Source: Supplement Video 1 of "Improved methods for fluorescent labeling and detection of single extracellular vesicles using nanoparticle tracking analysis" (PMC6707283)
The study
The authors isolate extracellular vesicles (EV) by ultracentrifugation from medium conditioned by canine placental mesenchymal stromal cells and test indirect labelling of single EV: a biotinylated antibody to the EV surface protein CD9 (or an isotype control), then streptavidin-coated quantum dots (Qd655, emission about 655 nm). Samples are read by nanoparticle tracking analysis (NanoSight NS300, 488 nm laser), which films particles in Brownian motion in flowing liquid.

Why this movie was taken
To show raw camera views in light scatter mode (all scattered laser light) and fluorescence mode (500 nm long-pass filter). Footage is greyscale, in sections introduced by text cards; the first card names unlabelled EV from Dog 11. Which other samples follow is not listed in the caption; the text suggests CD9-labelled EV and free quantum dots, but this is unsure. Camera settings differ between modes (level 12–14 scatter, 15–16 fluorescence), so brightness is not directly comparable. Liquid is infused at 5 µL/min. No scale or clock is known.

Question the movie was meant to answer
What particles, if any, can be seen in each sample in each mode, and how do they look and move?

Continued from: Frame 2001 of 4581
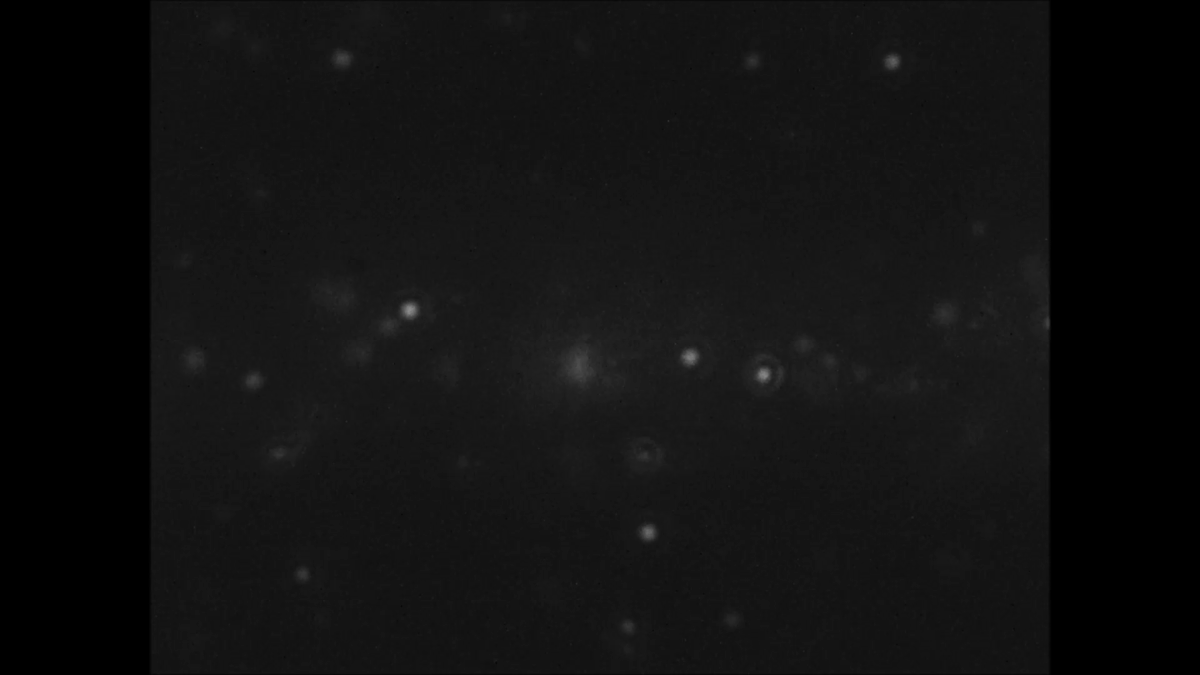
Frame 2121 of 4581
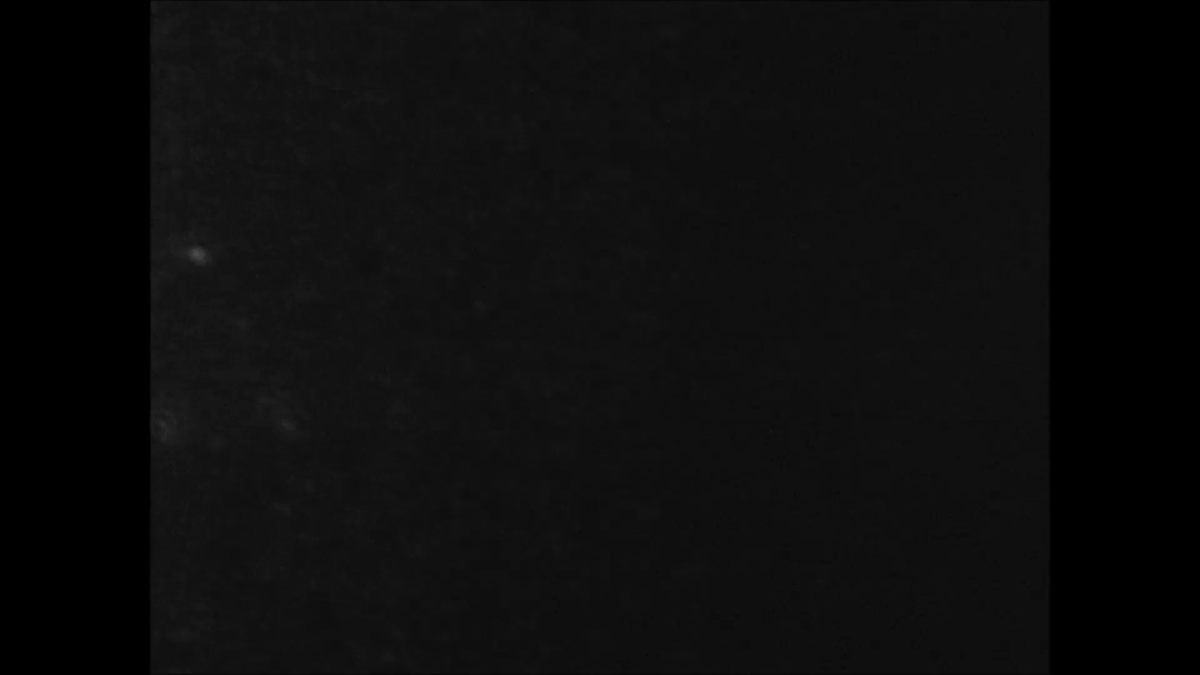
The quantum dots go on emitting while flow carries the labelled particles downstream, but not at one speed. The diffuse glow crosses about 30% of the field in 100 frames and overtakes a sharp point that covers only about 20%. Flow at different depths would produce this; Brownian motion alone is unlikely to sustain such a lead. The glow holds together throughout, so it behaves as one object, perhaps a strongly out-of-focus particle or a cross-linked cluster.

All particles dim together early on, before the caption reads 14, so reduced camera sensitivity is likelier than bleaching. The faintest drop out, suggesting that they carry few dots or lie out of focus, and that any count of labelled vesicles depends on the detection threshold.

In the last frame most of the field goes dark, but the vesicles have not been replaced. The faint spots left on the upstream side lie where the bright particle that had just entered and its ringed neighbour should have drifted. Speckle shows only around them, on the upstream half, so the filter is probably caught partway through being moved, with the same labelled particles still passing.

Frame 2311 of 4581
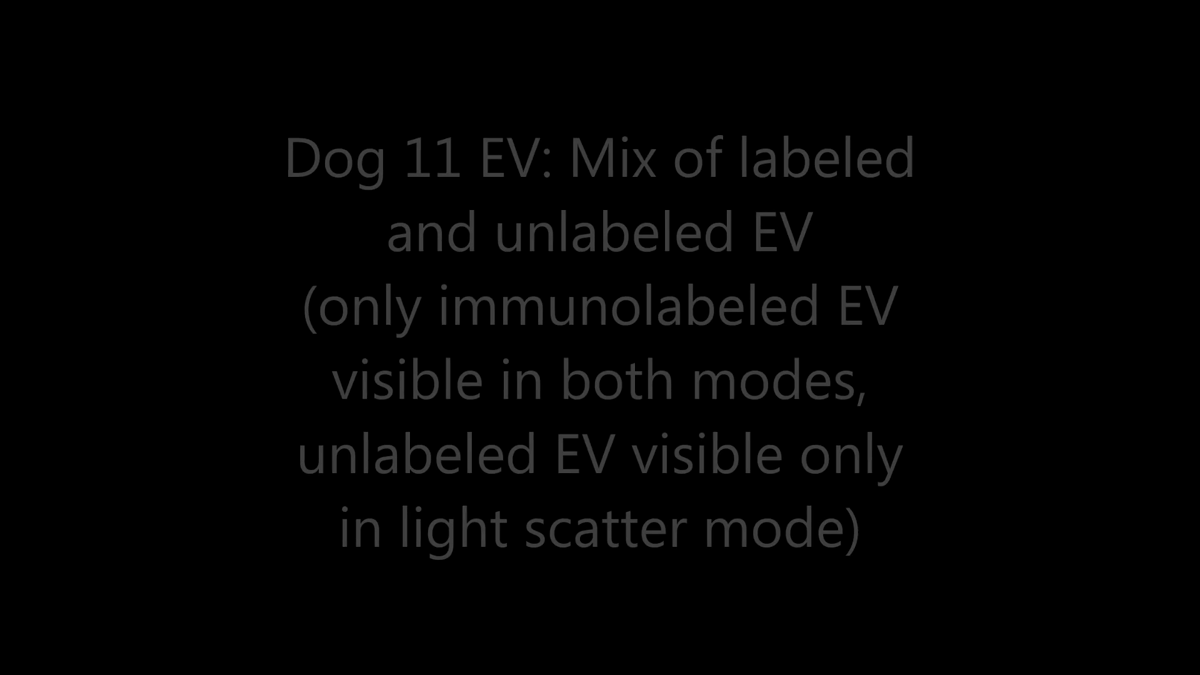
The labelled vesicles are now seen by the laser light they scatter, and the same individuals make the crossing. With the view marked light scatter, at least four particles that were emitting just before, including the bright one that had entered last, appear about 4% of the field downstream as scatterers 16 frames later. This repeats, in the opposite direction, the match seen when the labelled sample first switched modes. Scatter again includes particles whether or not they carry dots.

Flow still differs between particles: the ringed scatterer crosses about 28% of the field in 126 frames, while a diffuse glow covers about 40% and pulls ahead. A similar glow in both modes fits a strongly out-of-focus object and shows that such glows need not mean dense labelling. All particles dim together when the setting falls from 14 to 13, so none has lost material.

The card then announces a mix of labelled and unlabelled vesicles. Particles seen only in scatter could be unlabelled, but also poor in CD9 or too weakly labelled. Dots or antibody might also transfer between vesicles after mixing.

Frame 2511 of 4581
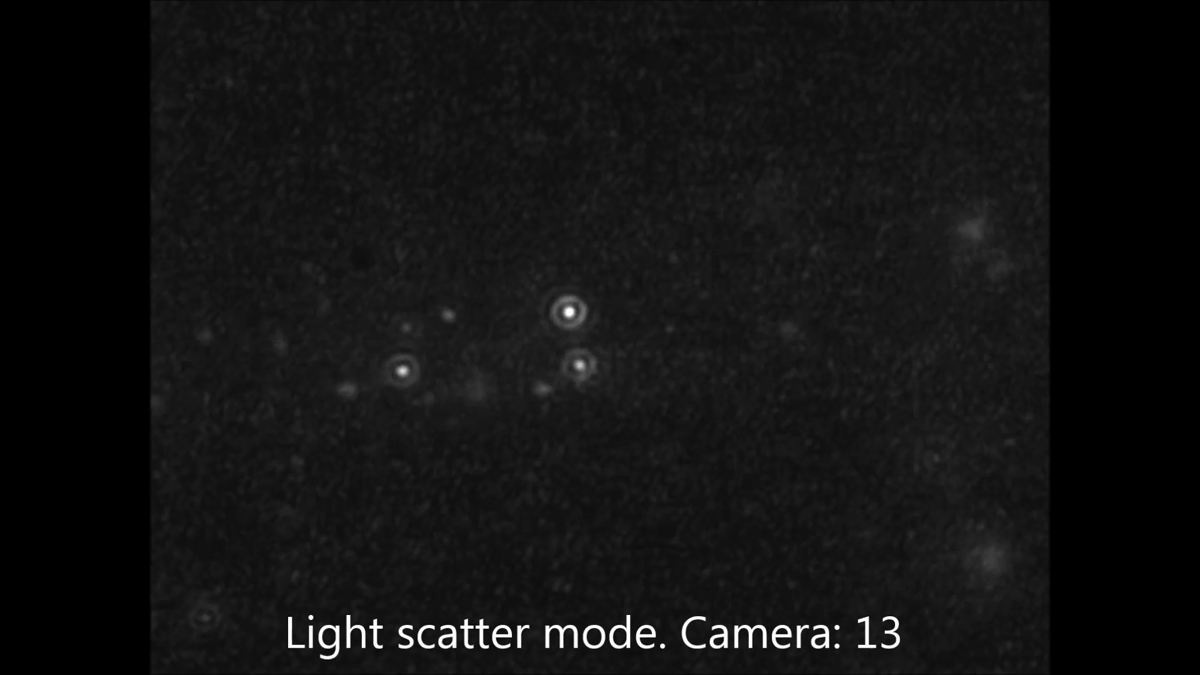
The mixed population is now flowing through the detector, but scattered laser light cannot yet sort labelled from unlabelled vesicles. Three ringed particles dominate, with roughly ten fainter points and diffuse glows, much as in both earlier preparations. That similarity is expected if quantum dots add little to a vesicle's scatter. The brightest particles are therefore probably large, optically dense or clumped rather than rich in CD9, and the diffuse glows probably lie far from focus.

If the label stays where it was attached, switching to fluorescence should leave only a subset of particles visible, ideally including some that can be matched across the switch. The added vesicles presumably carry unoccupied CD9, so leftover antibody and dots could still label them. The biotin–streptavidin bond is very stable, making such leftovers, or antibody coming off CD9, likelier routes of transfer than dots leaving their biotin. One footage frame shows neither transfer nor motion.

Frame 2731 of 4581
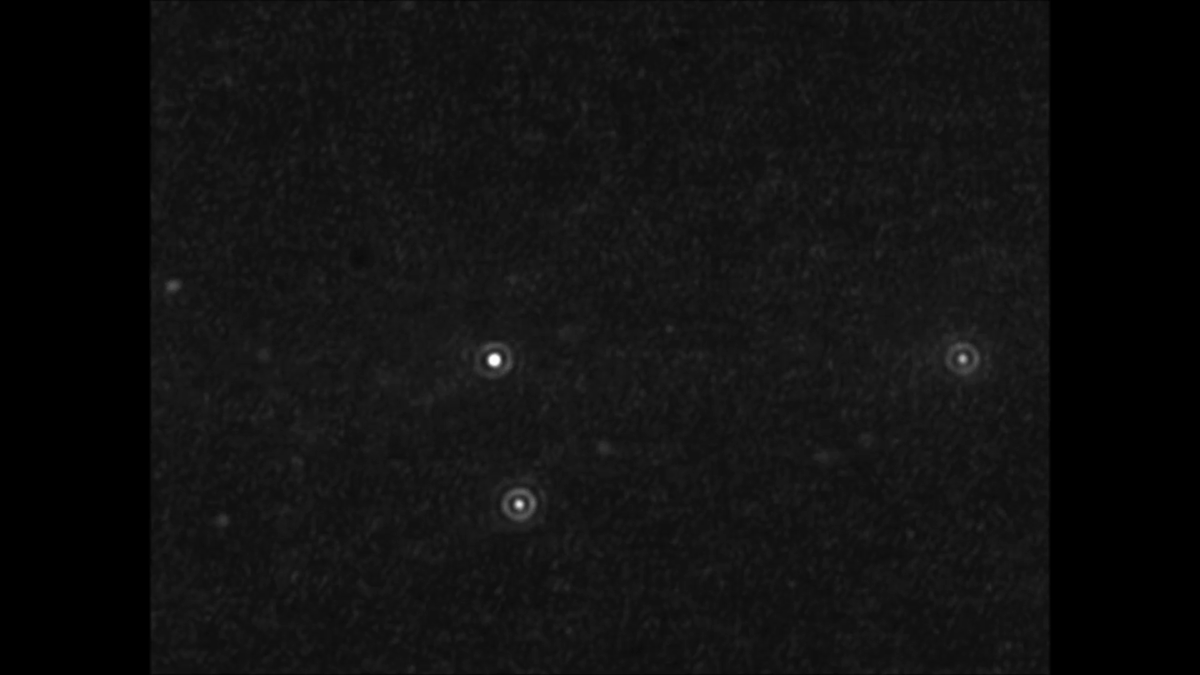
Flow is renewing the mixed vesicle population, and Brownian motion is visible on top of that drift. The three ringed particles seen earlier move on, and the three present now are newcomers. Most ringed particles advance about 15–20% of the field per 37 frames, faster than the labelled sample in fluorescence, so flow probably differs between recordings. Among the current trio, one particle shifts sideways one way while the other two shift the opposite way. Oblique flow alone would not do that, so random buffeting is likely.

A diffuse glow again outruns the ringed particles, brightens, then travels beside a sharp point at a similar speed. The two were farther apart before, so they need not be bound.

Only about five faint particles now accompany the trio. A sparse suspension would fluctuate this way, so single-view counts are unreliable. The label has disappeared, but a ringed particle tracked across that point and the unchanged speckle suggest that scatter continues, leaving vesicle labelling and dot transfer untested.

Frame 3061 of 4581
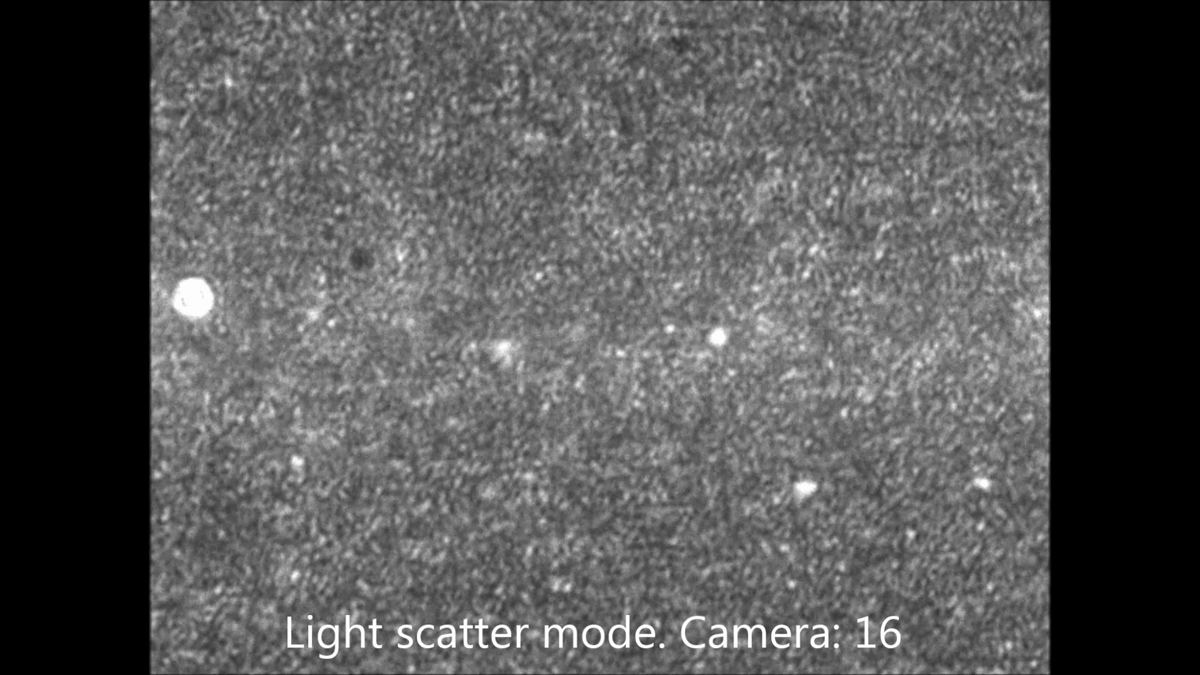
The mixed sample now sorts itself: in fluorescence mode only a few of its vesicles glow. From frame 2745 to 3049, at levels rising to 16, some two to five emitters show per view, against about twenty scatterers shortly before and about twenty-five emitters in the fully labelled preparation. A caption attributes the fall to the unlabelled vesicles dropping out. The emitters drift about 4% of the field every 8 frames, the speed seen in scatter, and a diffuse glow among them outruns sharper points.

Single particles support the authors' reading. Two of the three ringed scatterers carry their light across the switch, as do two or three faint points. The third ringed particle and a fairly bright point near the upstream edge do not, so emission does not simply follow scatter; the third was already fading, however, and may have left focus.

At the switch back, the last fluorescence view is almost empty, yet 8 frames later several compact particles scatter well inside the field. Flow could not have brought them in so fast, so these vesicles were probably present without detectable dots. The vesicle added without label has evidently not become bright, but weak transfer or labelling would be missed.

Scatter at 16 gives much brighter speckle, from higher sensitivity rather than more vesicles. One saturated disc dominates, its core and rings probably merged by saturation, and several faint spots stay put, so they are stuck or fixed speckle.

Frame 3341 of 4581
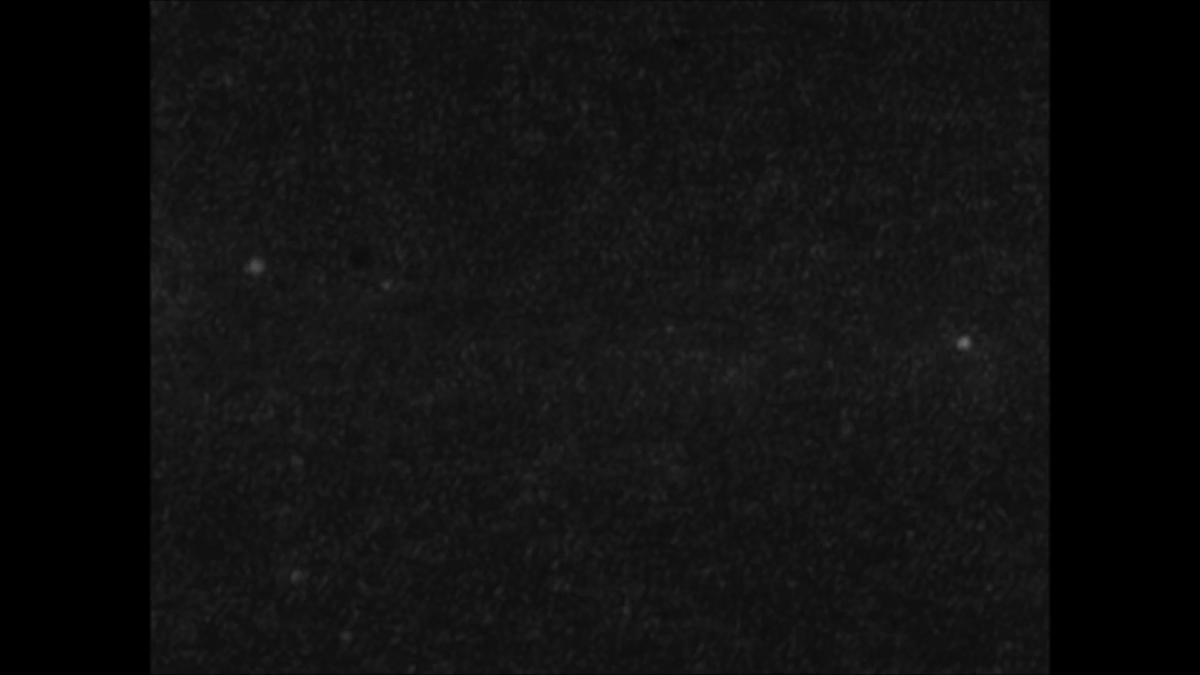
Flow sweeps the dominant scatterer of the mixed sample across the view while its neighbours move independently. Its saturated disc opens into a point with rings as the camera level falls from 16 to 13, supporting the view that saturation, not particle size, gave the disc its width. About three-quarters of the way across it dims to faint rings and is lost, so it probably left the focal depth or the laser sheet before leaving the field.

That particle advances about 17–19% of the field per 47 frames, then nearly 30%. Later, a fainter one appears to quicken similarly. Changing flow or passage into a faster layer could explain this; random buffeting would not sustain it. The fainter particle also overtakes a neighbour after the two have travelled side by side, so that pair is probably unbound.

Several faint spots, and a dark one, have now held position for 280 frames, confirming that they are not drifting vesicles. About ten moving particles show per view, most of them faint, roughly half as many as in this sample's first scatter view. Only two or three stay clear, so sparse sampling alone changes the count considerably. The mode label has gone, but persistent speckle suggests scatter. Which of these particles carry dots cannot be told until the filter returns.

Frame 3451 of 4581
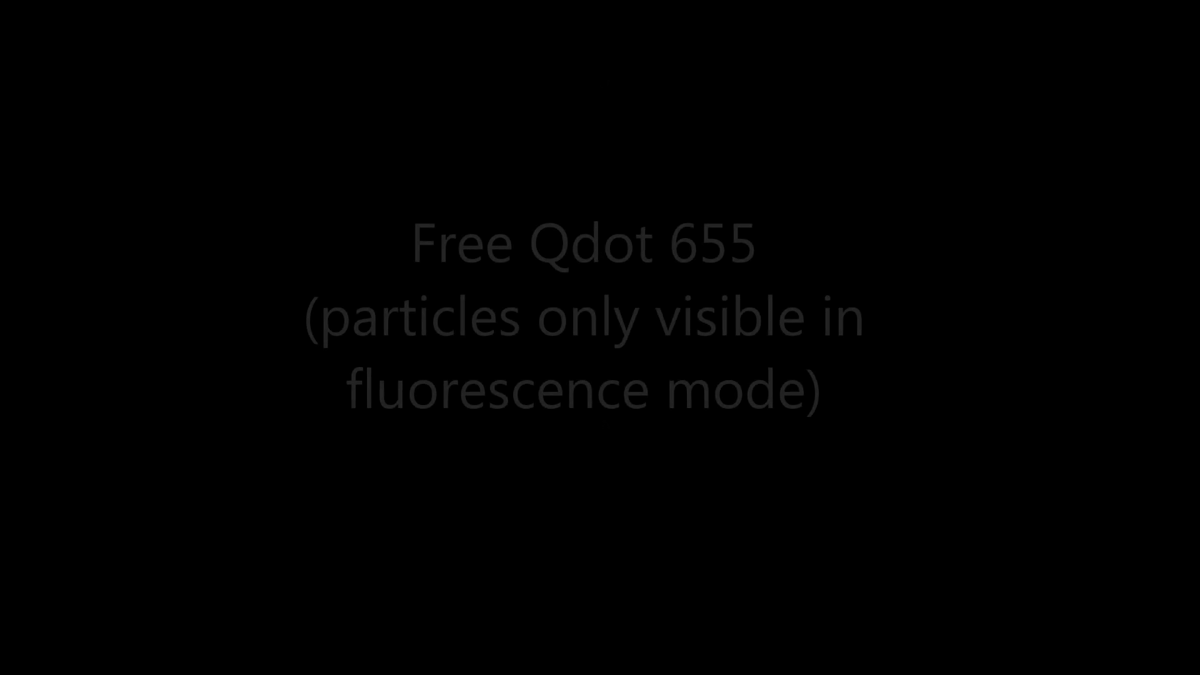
The mixed sample is filtered again, and once more only a few of its vesicles emit beyond 500 nm. About three to five show at once, against about twenty-five in the labelled preparation, even at camera level 16. Such sparse emission fits labelled vesicles diluted with unlabelled ones, and it repeats the mixture's first fluorescence view. The two clearest keep an almost constant spacing along the flow while each travels about 31% of the field in 55 frames, as bulk drift predicts; a dimmer neighbour lags.

One of these can be followed across the switch: the bright scatterer that had entered upstream glows faintly at once, then clearly as the camera level rises, so a single particle both scatters and fluoresces. A much fainter scatterer downstream also turns out to emit, while a brighter one near it is not seen, although it left the field while sensitivity was still low. Scatter strength is therefore a poor guide to labelling. The stationary spots do not fluoresce, so they probably scatter light without dots.

The next card announces free Qdot 655, reportedly visible only in fluorescence. If so, fluorescence alone cannot identify a vesicle; matching scatter is stronger evidence. Free dots, being much smaller than most vesicles, should scatter negligibly and jitter faster.

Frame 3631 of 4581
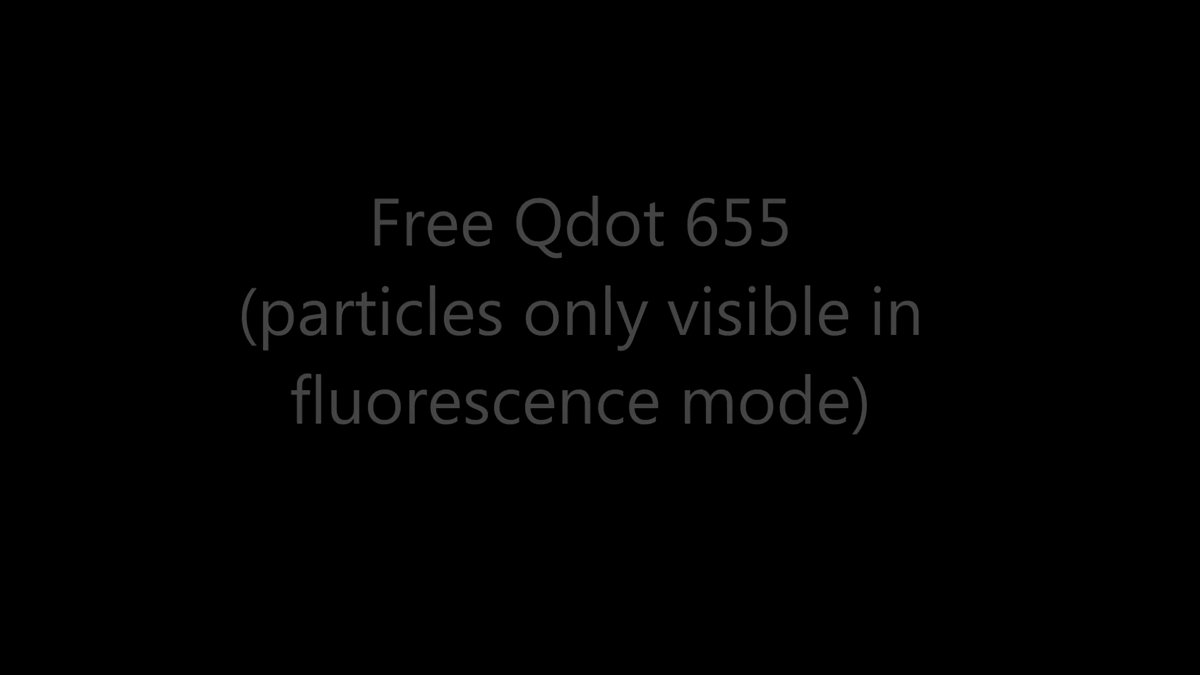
No particles appear in this interval: the free Qdot 655 card brightens, holds and begins to fade, so the quantum dots' behaviour without vesicles is still the authors' claim and not something this movie has shown.

The coming footage should test two things. If single dots are detectable, their fluorescence should tend to flicker, because individual quantum dots are known to blink, whereas a vesicle carrying many dots should glow more steadily. A coated dot is roughly 15–25 nm across, so it should diffuse several times faster than a 100 nm vesicle and may blur or vanish between exposures. Steady, bright or slowly jittering emitters would suggest dot clusters instead. Any mobile particle in scatter would point to large clusters or contamination. Even a clean result would not replace the isotype control, since free dots cannot reveal nonspecific antibody binding to vesicles.

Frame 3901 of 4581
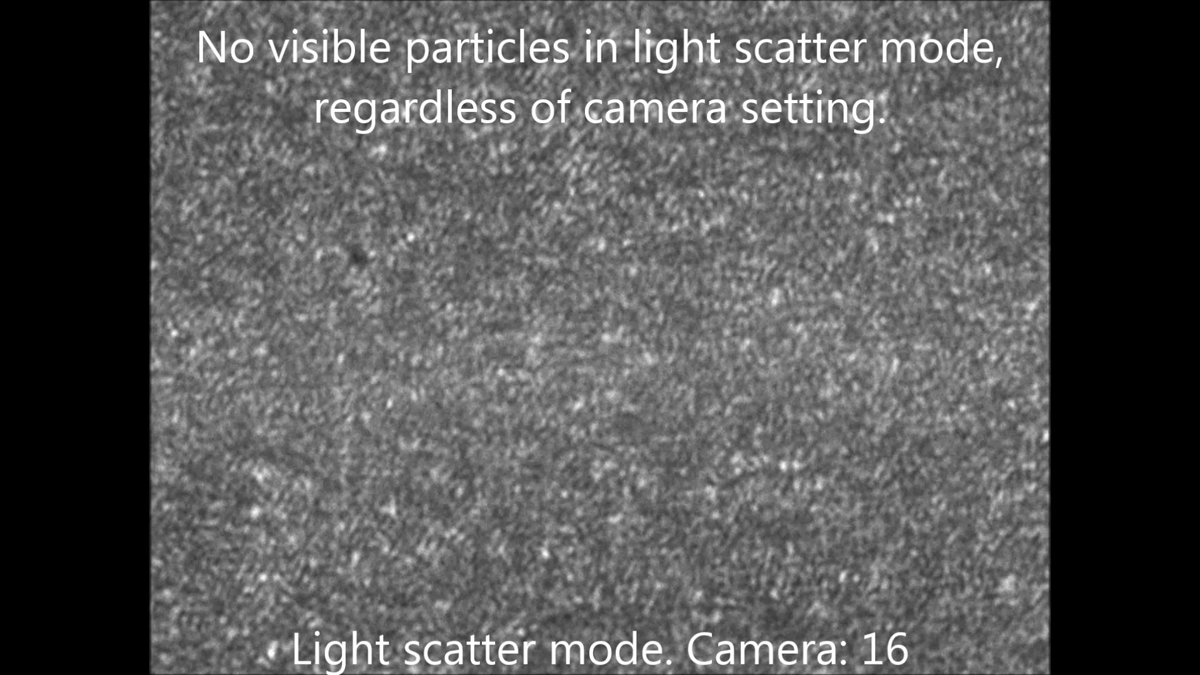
The free quantum dots, if they are in the beam, scatter too little laser light to be seen, and no drifting particle appears in scatter as the camera level rises from 13 to 14 to 16. With size alone considered, a 20 nm dot would scatter about 15,000 times less than a 100 nm vesicle; its dense semiconductor core would offset only part of that. No large dot clusters or contaminants cross the sampled views either.

This supports reading the mobile scatterers in the labelled sample as vesicles or other sizeable particles rather than single free dots. Until fluorescence shows the dots, however, an empty or very dilute sample would look the same.

The speckle brightens with the camera level, but its brighter grains and a dark spot stay in place. It is therefore probably stray light from the chamber or optics, which weakens my earlier suggestion that unresolved particles contribute to it.

